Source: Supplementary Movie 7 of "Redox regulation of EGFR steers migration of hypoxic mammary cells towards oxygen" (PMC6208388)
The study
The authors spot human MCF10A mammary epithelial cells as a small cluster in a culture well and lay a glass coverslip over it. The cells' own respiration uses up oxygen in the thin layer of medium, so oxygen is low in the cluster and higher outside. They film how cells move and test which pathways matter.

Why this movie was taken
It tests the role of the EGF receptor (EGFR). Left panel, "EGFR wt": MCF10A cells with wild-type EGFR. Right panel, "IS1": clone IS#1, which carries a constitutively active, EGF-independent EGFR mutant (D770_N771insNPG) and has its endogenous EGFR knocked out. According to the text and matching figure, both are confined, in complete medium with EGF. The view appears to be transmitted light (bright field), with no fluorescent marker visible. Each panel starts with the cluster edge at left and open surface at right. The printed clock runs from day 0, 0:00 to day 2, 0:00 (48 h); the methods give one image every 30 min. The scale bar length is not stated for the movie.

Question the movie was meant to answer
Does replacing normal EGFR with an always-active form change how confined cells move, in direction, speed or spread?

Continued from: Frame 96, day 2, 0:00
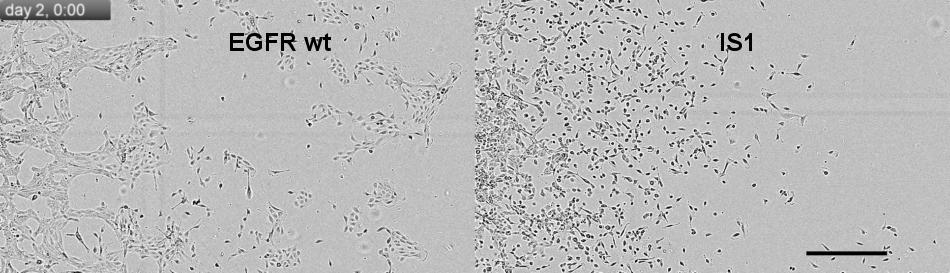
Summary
MCF10A cells under glass consume oxygen, probably making a gradient that rises outward. Oxygen is not visible here, but the same study's sensor movie shows such a gradient around a confined cluster within about half an hour.

Wild-type cells first spread, and from about 3 h their margin moved outward. From 7:30 on day 0 holes opened behind the leading cells, and by day 1, 0:30 these formed a detached band. It frayed, re-linked and shed stragglers, yet kept going to 48 h, gaining about four and a half scale-bar lengths. The main mass advanced much less and drew into cords around rounded holes. The band's independence argues against pushing from behind and fits a cue that travels with it.

IS1 cells elongated within 1.5 h, then advanced along much of their margin, more slowly than wild type. Tongues formed by 12:30, loosened by day 1, 0:30, and re-formed near 4:00–6:30 before scattering again. Small groups kept advancing at the tip. Behind them the scattered cells spread outward throughout day 1, most strongly after about 22:00: those more than a scale-bar length beyond the original edge rose from about 20 at day 1, 0:30 to about 200 at 48 h. By then IS1 cells filled a broad, mostly scattered field, farther out than the wild-type main mass. "Margin gains little" in several notes held over short intervals but hid this spread.

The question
Partly. Both populations went outward, so outward direction does not require EGFR that ligand can regulate. The IS1 tip gained about three scale-bar lengths against four and a half for the wild-type front; it started late, then averaged about two-thirds of wild-type pace, matching it only in bursts. The clearest difference is in spread: a detached wild-type band beside a continuous, scattered IS1 field (day 1, 4:00; day 1, 14:30; day 2, 0:00). Constant EGFR activity thus allows motility and outward spread, but IS1 showed no sustained collective front. This fits other work in which MCF10A migration toward oxygen depends on EGFR and reactive oxygen species (PMC9667613), and EGF loosens contacts in another epithelial line (PMC7140442).

The movie cannot assign this to EGFR signalling: there is one clone, starting densities differ, and it lacks unconfined, EGF-free and oxygen-measured comparisons. Division and cells entering the filmed area cannot be separated from migration.

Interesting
1. The wild-type front keeps a nearly constant pace, about a tenth of a scale-bar length per hour after its lag, even as the bulk falls far behind. This could be a travelling wave in which cells renew their own gradient, as described for confined MCF10A cells (PMC9667613) and for rings of Dictyostelium that move at constant speed (PMC8378850). Fairly sure of the pace, less of the cause. Test: image an oxygen sensor while blocking respiration.

2. Wild-type stragglers gather into compact islands. Two that could be followed crept outward at only about a third of the front's pace, and a stalled string was not restarted by brief contact with the bulk's chain (day 1, 20:00–21:30). They may sit where the gradient is shallow, or be less motile. Moderately sure they slow. Test: track cells beside oxygen maps, then impose a new gradient.

3. IS1 cells near the interior form flat, stable contacts while looser cells constantly change neighbours (day 1, 23:00 to day 2, 0:00). Local oxygen or density may override constant EGFR activity. Low confidence, since few cells could be matched. Test: label nuclei, E-cadherin and ERK activity, vary density and oxygen separately, and compare several clones.

